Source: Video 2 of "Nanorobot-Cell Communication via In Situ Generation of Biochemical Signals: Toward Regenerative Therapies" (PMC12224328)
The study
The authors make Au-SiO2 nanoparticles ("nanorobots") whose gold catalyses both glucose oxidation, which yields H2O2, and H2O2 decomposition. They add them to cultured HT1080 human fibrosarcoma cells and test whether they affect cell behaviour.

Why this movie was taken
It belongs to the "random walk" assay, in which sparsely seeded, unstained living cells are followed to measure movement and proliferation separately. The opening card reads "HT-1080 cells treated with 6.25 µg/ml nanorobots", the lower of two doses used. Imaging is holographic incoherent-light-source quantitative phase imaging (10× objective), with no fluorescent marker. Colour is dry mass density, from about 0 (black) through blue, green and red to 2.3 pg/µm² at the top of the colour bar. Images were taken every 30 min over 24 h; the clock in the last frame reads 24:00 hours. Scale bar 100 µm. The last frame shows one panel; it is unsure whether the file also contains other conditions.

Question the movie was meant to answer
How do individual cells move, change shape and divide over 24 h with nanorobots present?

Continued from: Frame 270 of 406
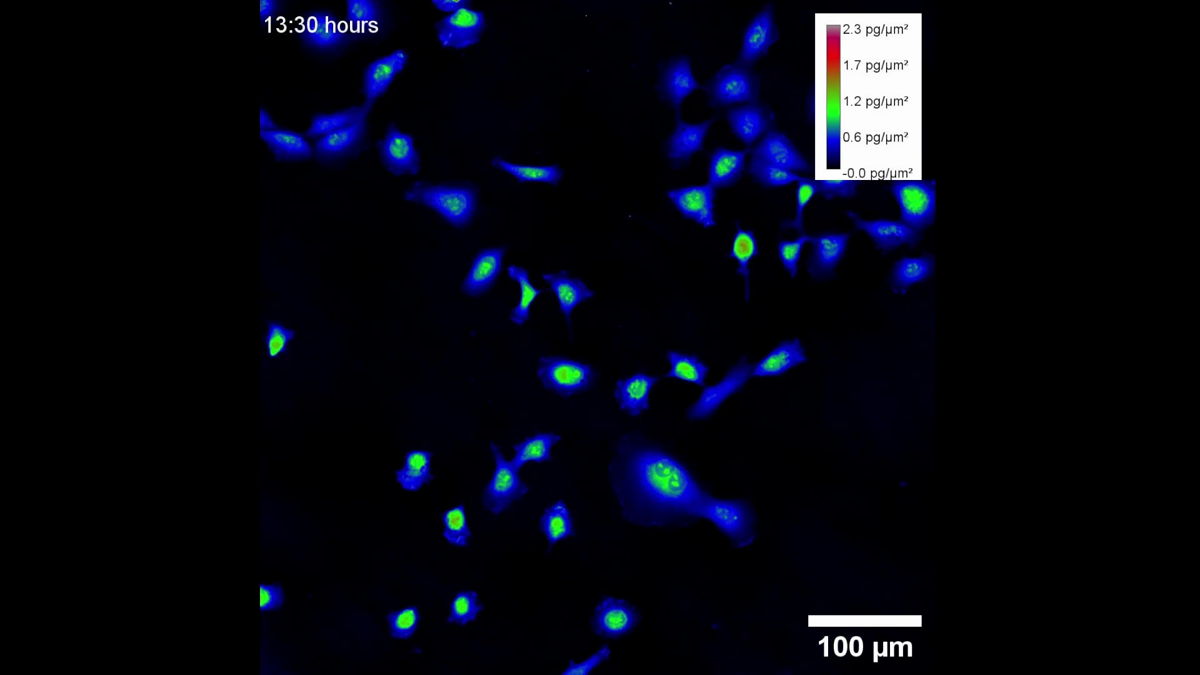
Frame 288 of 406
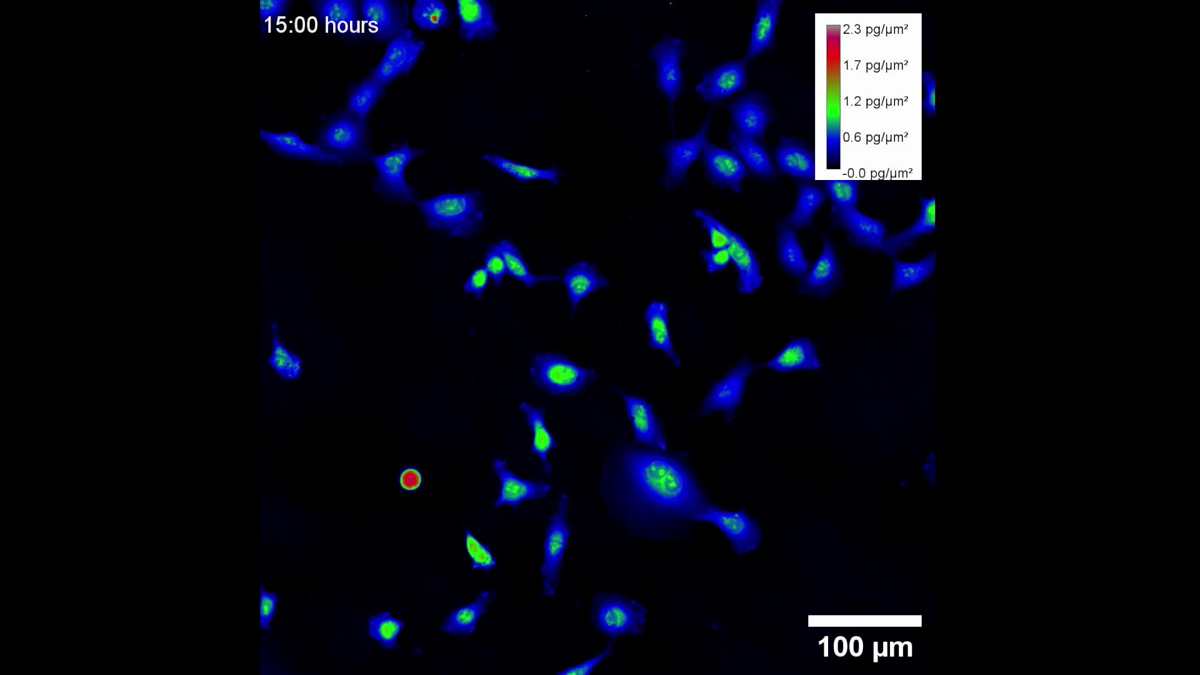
HT1080 cells carry two more mitoses through to respreading daughters, so at this dose division and adhesion recovery still work. The tailed cell below the chain was entering mitosis: by 14:00 its tail is gone and it is a sphere around 2 pg/µm², by 14:30 two touching bodies, and by 15:00 two flattening daughters. Meanwhile a chain cell stretches a long lamella under them by 14:30, and its body follows to lie alongside, about 55 µm from where it started, by 15:00. The overlap adds its mass to the daughters' at 14:30. A cell to the left of these, next to the two-armed one, follows the same schedule.

Compaction again proves a poor marker by itself. One cell leaves the elongated pair, contracts to about 1.2 pg/µm² at 14:30, then stretches out elsewhere by 15:00, as rear release and renewed protrusion would do. A lone compact cell has become a sphere above 1.7 pg/µm², probably entering mitosis.

At the upper edge, a flattened cell carries a tiny, very dense spot, perhaps engulfed debris or clustered nanorobots; without a particle label, neither can be confirmed.

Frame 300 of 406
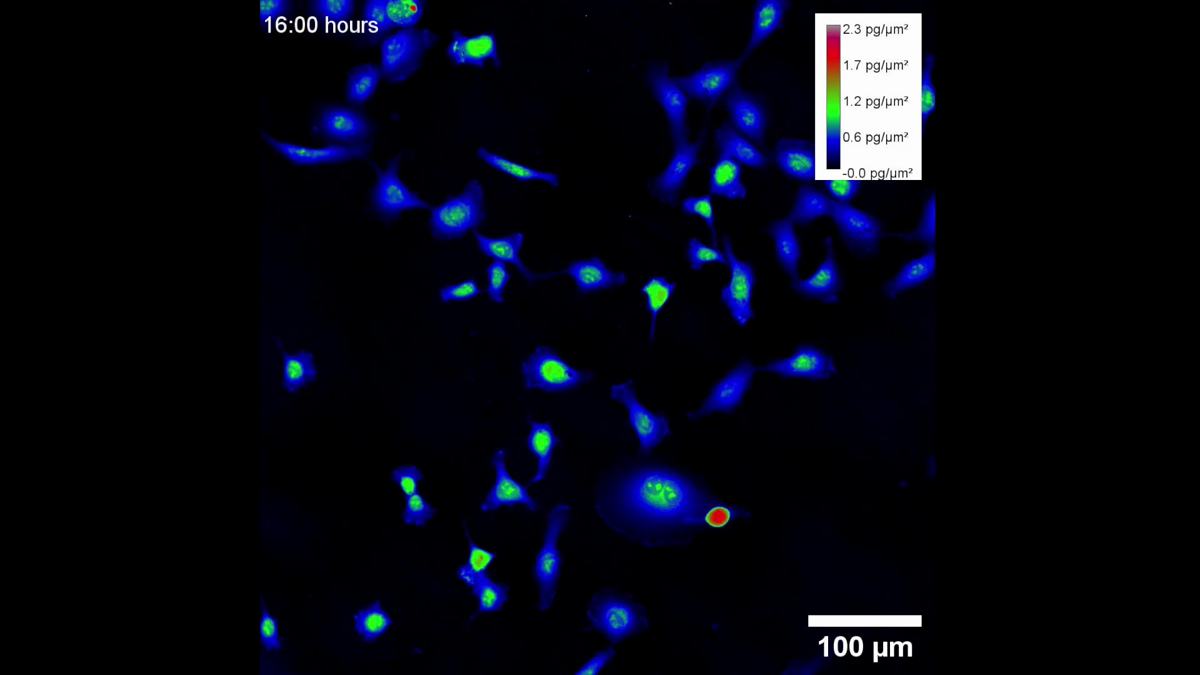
HT1080 cells complete another mitosis while the last two sets of daughters return to crawling. The lone sphere divided: by 15:30 it is a small, unequally dense body, probably caught around cytokinesis, and by 16:00 two joined daughters extend lamellae from opposite ends. Both pairs born near 14:30 flatten and separate, one to about 30 µm and the other to about 40 µm, so traction returns within roughly 1.5 h of division.

The cell attached to the large flat cell is still spread at 15:00, compacts by 15:30 and is a sphere above 1.7 pg/µm² at 16:00. Thin extensions on both sides are probably retraction fibres, which fits mitotic entry.

The cell below the two-armed pair crawls about 30 µm, drawing out a tail while its body thickens. A denser cell lower down contracts but stays angular as a neighbour reaches it, so mitosis is unproven for both. The dense spot stays with its moving host cell, favouring attachment or uptake over drifting debris.

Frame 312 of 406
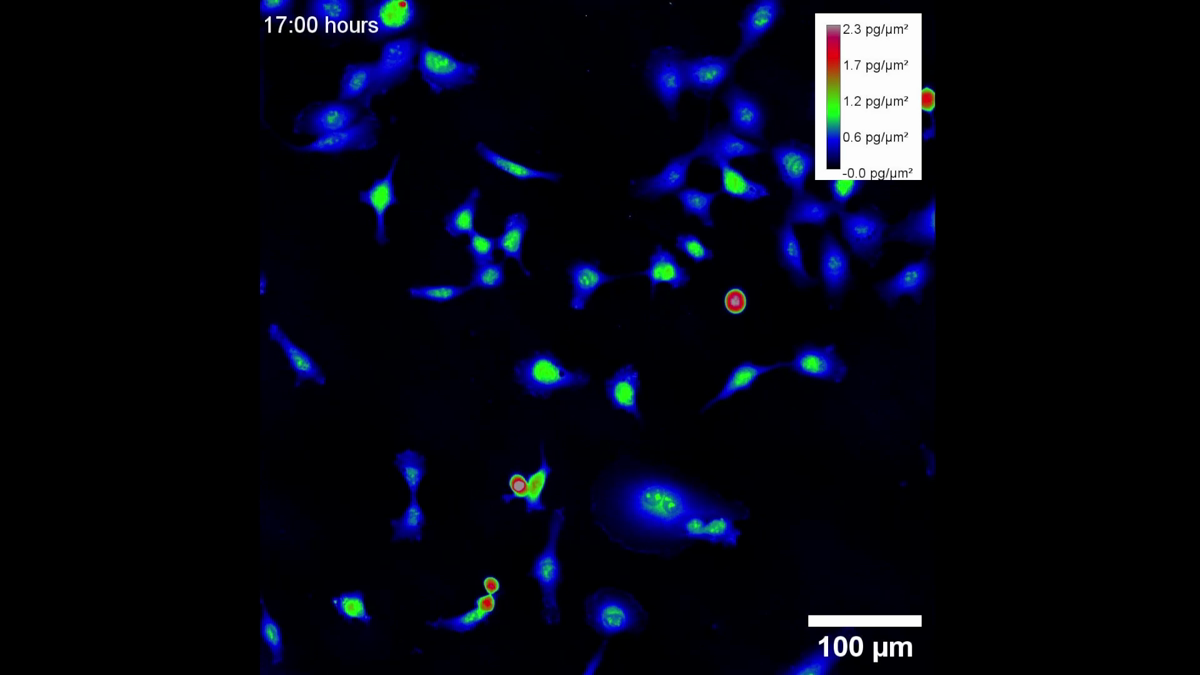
HT1080 cells pass through another burst of mitoses, each at a different stage. The sphere on the large flat cell has divided: by 16:30 it is two bodies of unequal thickness, and by 17:00 both have flattened. The spread cell left of the chain completes the cycle fastest. At 16:30 it is a sphere with a dense bar across its centre, plausibly a metaphase plate seen edge-on. By 17:00 two respreading daughters lie about 25-30 µm apart.

The two cells whose contraction I left unproven now differ. The lower angular one becomes a pair of small bodies above 1.7 pg/µm², probably fresh daughters, though later flattening must exclude fragmentation. The tailed one simply respreads, so its thickening was probably migratory contraction.

The elongated cell near the chain rounds to about 2.3 pg/µm² within 30 min, probably entering mitosis. A triangular cell also rounds, but contact with its neighbour hides the outcome. The daughters of the lone sphere that divided at about 15:30 crawl apart to about 40 µm on a thin link.

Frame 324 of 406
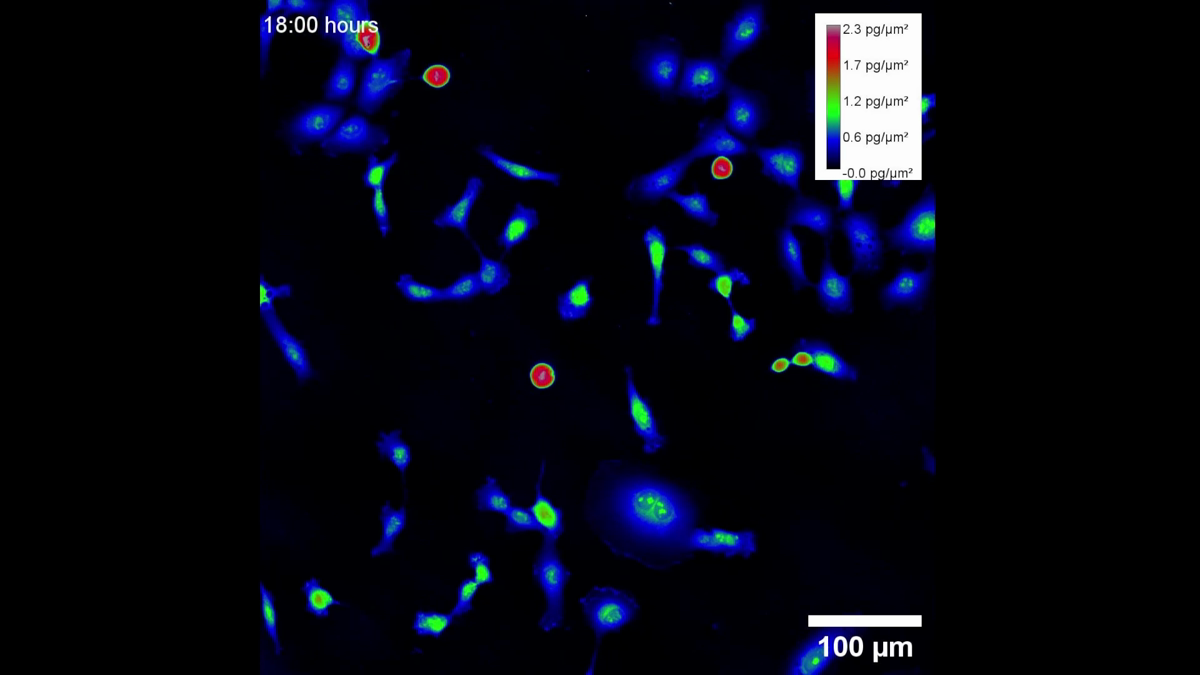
HT1080 cells hit another dense run of mitoses, and at this dose they still pass from adhesion to division to adhesion quickly. The cell below the upper-left group shows it best: a two-armed spindle at 17:00, a sphere around 2.3 pg/µm² at 17:30, and by 18:00 two daughters lying along the arms' old axis. Retraction fibres may have guided both division and respreading, as in other cells.

The sphere near the chain is a dense two-lobed body at 17:30, then two daughters about 35 µm apart on a thin link. A tailed cell beside it also rounds and becomes two bodies. The angular cell's products flatten, ruling against fragmentation. Two thin cells replace the rounded triangular one, so it probably divided too.

Three more cells become spheres by 18:00, probably entering mitosis. One thickens around a small low-density spot, perhaps a vacuole, and keeps a notch there. At the upper edge, the cell with the tiny dense spot lies within a mass that also passes 2 pg/µm², but crowding hides whether it divides. The daughters of the earlier lone sphere separate to about 60 µm, so migration continues alongside division.

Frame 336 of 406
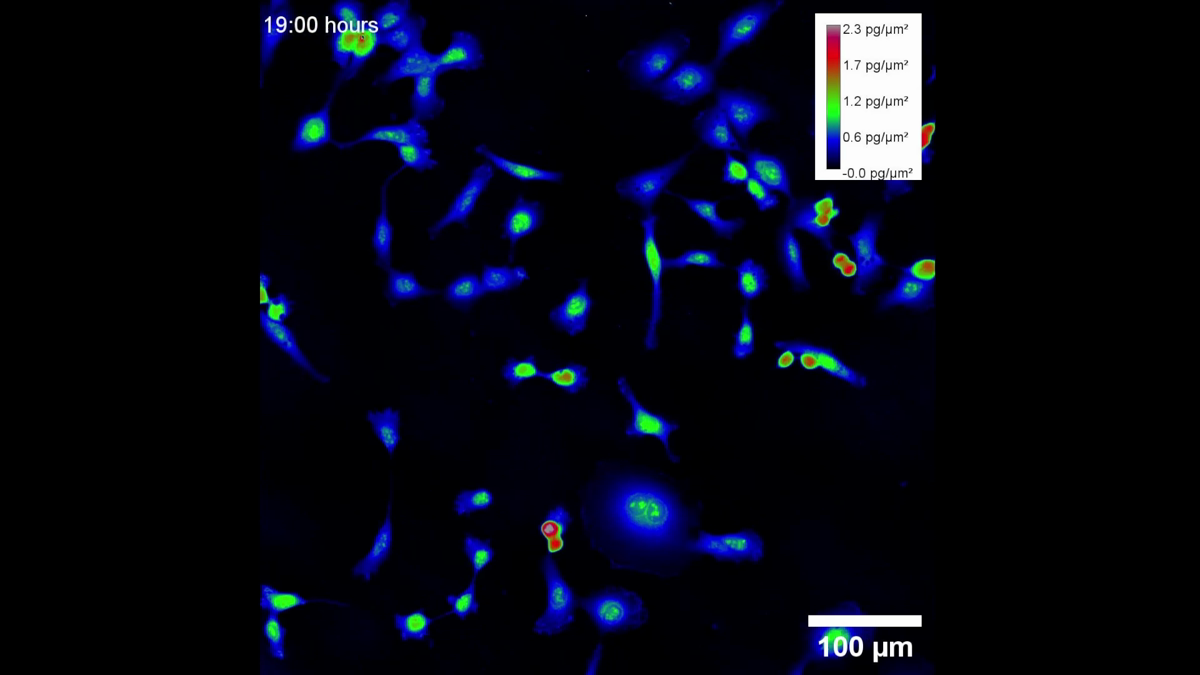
HT1080 cells finish the pending mitoses while others enter, so division remains frequent late in this low-dose treatment. The three spheres seen at 18:00 each become two bodies by 18:30, confirming mitosis. The notched one yields joined daughters, and its denser daughter keeps a notch at 19:00, as if it had inherited the possible vacuole.

The tailed cell left of the large flat cell thickens past 2 pg/µm² by 18:30, then becomes two dense lobes, probably in cytokinesis. A spread cell in the right-hand group is apparently replaced by a dense dumbbell within 30 min, so it probably rounded and furrowed between samples. A dense teardrop-shaped neighbour also becomes two-lobed.

Two small bodies beside a thicker cell, probably daughters, stay compact near 1.5 pg/µm² for the whole hour. Delayed respreading or early death is possible; other daughters show lamellae within an hour.

Near the lower left, a compact cell crawls about 30 µm, drawing out a long tail.

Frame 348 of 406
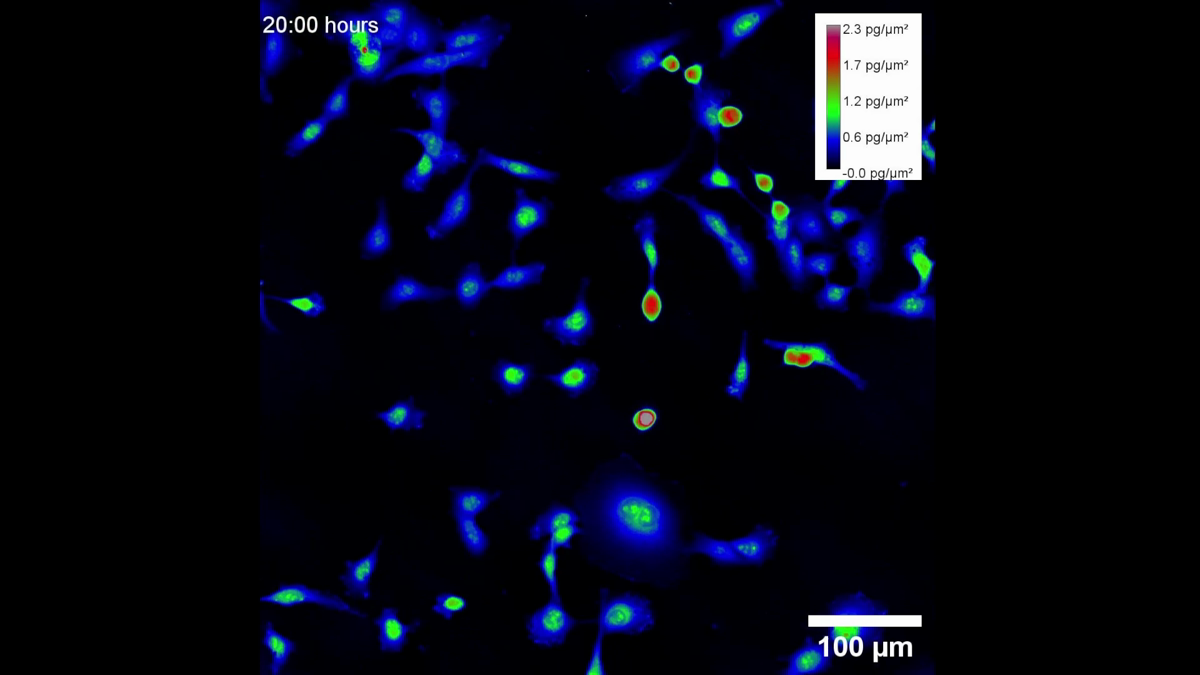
HT1080 cells finish the pending divisions while another wave enters mitosis. The dumbbell cell and its two-lobed neighbour are each two bodies by 19:30 and flattening daughters by 20:00, confirming cytokinesis. The pair left of the large flat cell respreads out of step: the lower daughter is thin at 19:30 while the upper is still near 2 pg/µm². Part of that thickness is probably overlap, because by 20:00 the upper body has become two cells, too much mass for one daughter; a thin neighbour had slipped under it.

An attached cell at far upper left is two-lobed at 19:30 and two elongated daughters by 20:00. Two right-hand cells, still unrounded at 19:30, are each replaced by two small dense bodies about 20-30 µm apart, so they probably rounded and divided between samples. The tailed cell above the large flat cell, the long thin cell and one upper cell become dense and rounded, probably entering mitosis.

The two unspread bodies stay dense and move together against the thicker cell. They first appeared about 2 h ago, so ordinary respreading looks less likely; death or engulfment is possible but unproven.

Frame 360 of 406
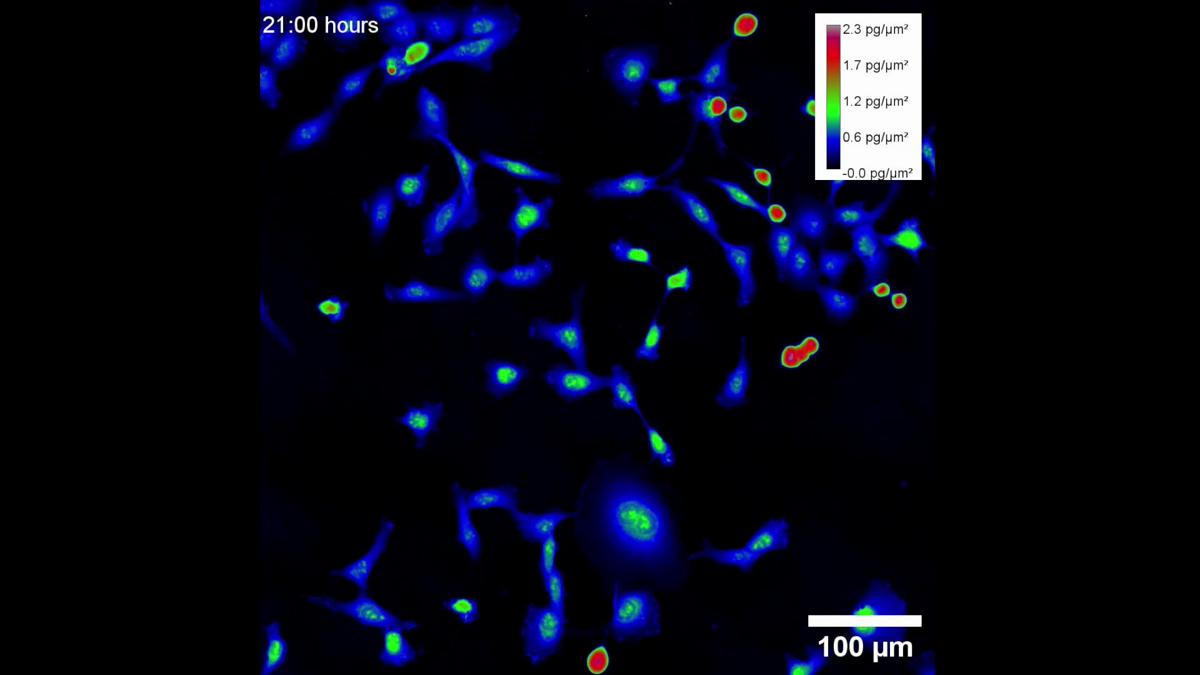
HT1080 cells bring the pending mitoses to completion, though their daughters re-adhere at very different speeds. The dense sphere above the large flat cell becomes two flattening cells by 20:30, and by 21:00 they lie about 55 µm apart on a thin link. The ovoid on the tailed cell splits and separates similarly, and the sphere at upper right becomes two bodies. One adherent cell at the right edge thickens by 20:30 and is replaced by two small dense bodies by 21:00. An upper cell and the bottom tailed cell newly round up, probably entering mitosis.

Of the two daughter pairs first seen at 20:00, one flattens within an hour while the other remains compact and becomes denser. Slow adhesion recovery, or damage, could explain that.

The long-unspread bodies look like one sphere at 20:30; by 21:00 the thicker neighbour has withdrawn its arms into the same lobed mass. That makes simple engulfment by a spread cell less convincing. Mitosis of the neighbour or shared death remains open.

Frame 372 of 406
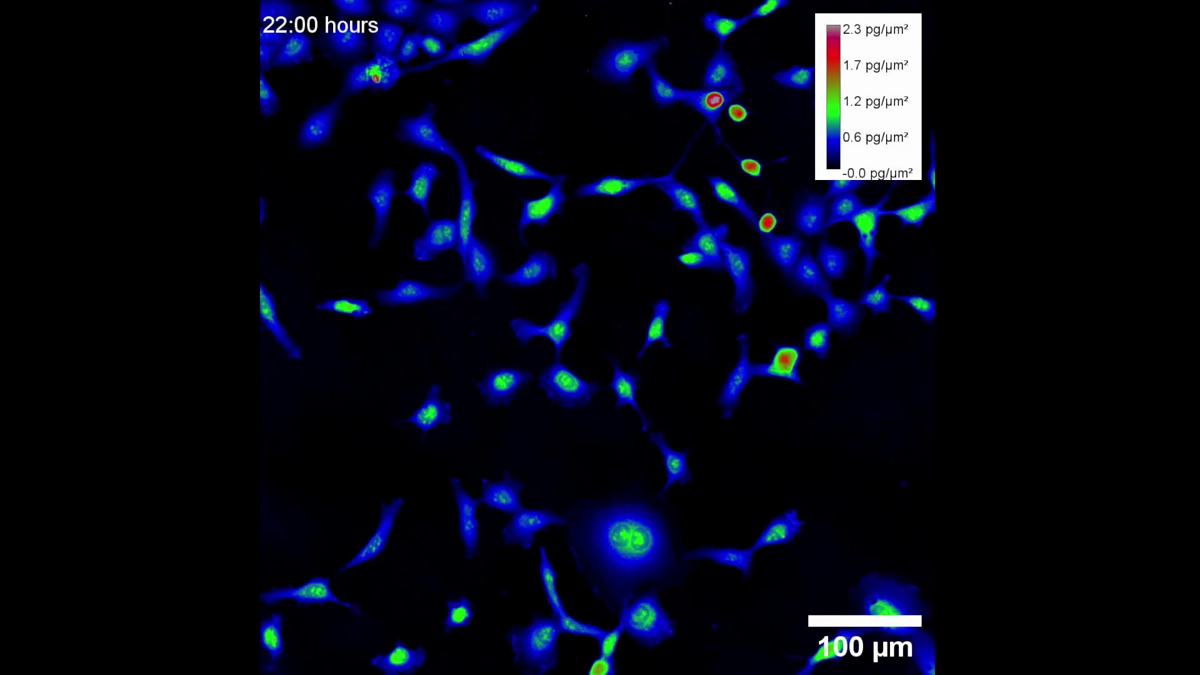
HT1080 cells complete four pending mitoses: the upper sphere, the upper-left ovoid and the bottom sphere are each two bodies by 21:30, and the small right-edge pair first seen at 21:00 is already flattening. By 22:00 that pair has spread and separated, so adhesion and traction can recover within an hour.

The lobed mass resolves into a large dense body and a smaller flattening cell. By 22:00 the large body has dropped from about 2 to 1.7 pg/µm² and grown corners, while the smaller cell has crawled off. The large body still holds about 600 pg, well above the roughly 380 pg of the two long-unspread bodies. This argues against the shared death I left open and favours division of the neighbour, with one product still joined to or overlapping them.

Four small upper-right bodies remain dense throughout; one, overlying a spread cell, thickens to about 2.3. Slow re-adhesion or damage is possible, but other daughters spread normally in the same dish.

The large flat cell never rounds. Its two adjacent nuclear profiles, each with its own nucleoli, are now clear, so it is probably binucleate.

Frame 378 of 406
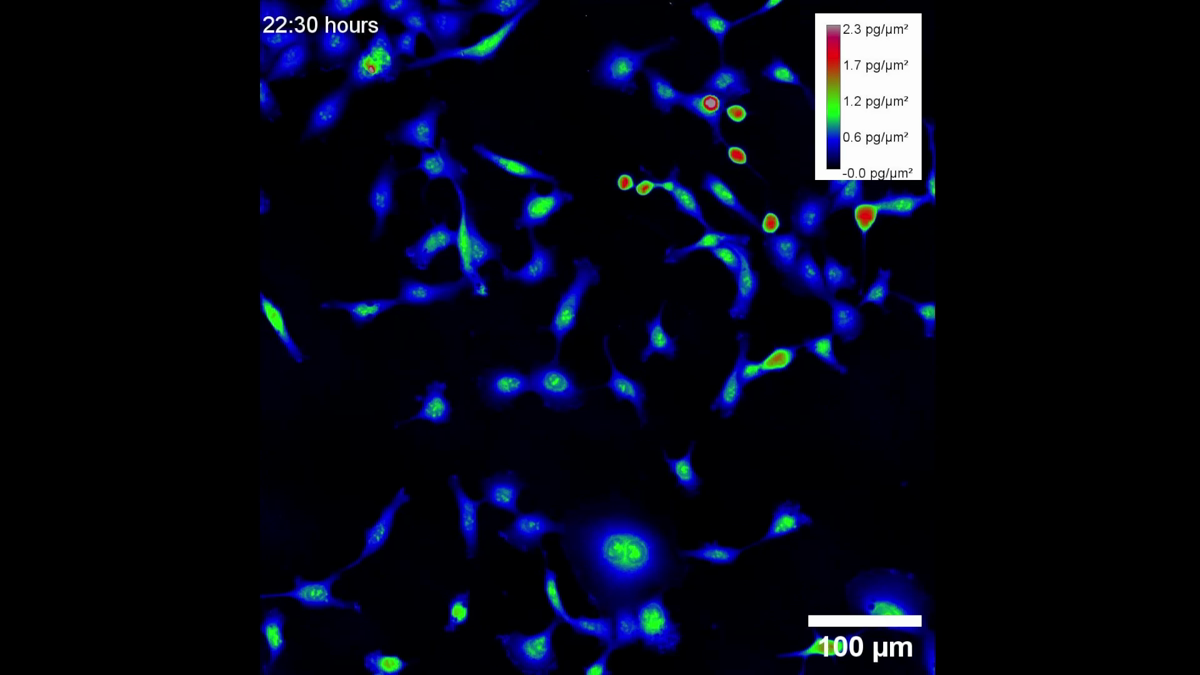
HT1080 cells keep entering and completing mitosis at 22.5 h. The elongated cell with an arm touching its right-hand neighbour is replaced by two dense bodies about 17 µm apart, so it probably rounded and divided between samples. A star-shaped cell at the right withdraws its arms into a teardrop above 1.7 pg/µm², still anchored by a thin fibre. It is probably entering mitosis, though only division will exclude damage.

The large lobed body loses mass because a second cell leaves it: a thinner cell of about 190 pg draws out on one side, and the body falls from about 600 to 420 pg, near 1.4-1.5 pg/µm². The leaver is probably the neighbour's other daughter. What stays matches the two long-unspread bodies together, so they have not lost mass, which argues against lysis. The four compact upper bodies still have not spread. One shifts about 15 µm and loses its side filament, but recoil or pulling by a neighbour could move it as readily as its own traction.

The Y-shaped central cell gives up one arm and becomes a spindle along the other, as expected when one protrusion wins and myosin retracts the rest. Below it, a cell loses the thread to its lower partner, while two others make contact.

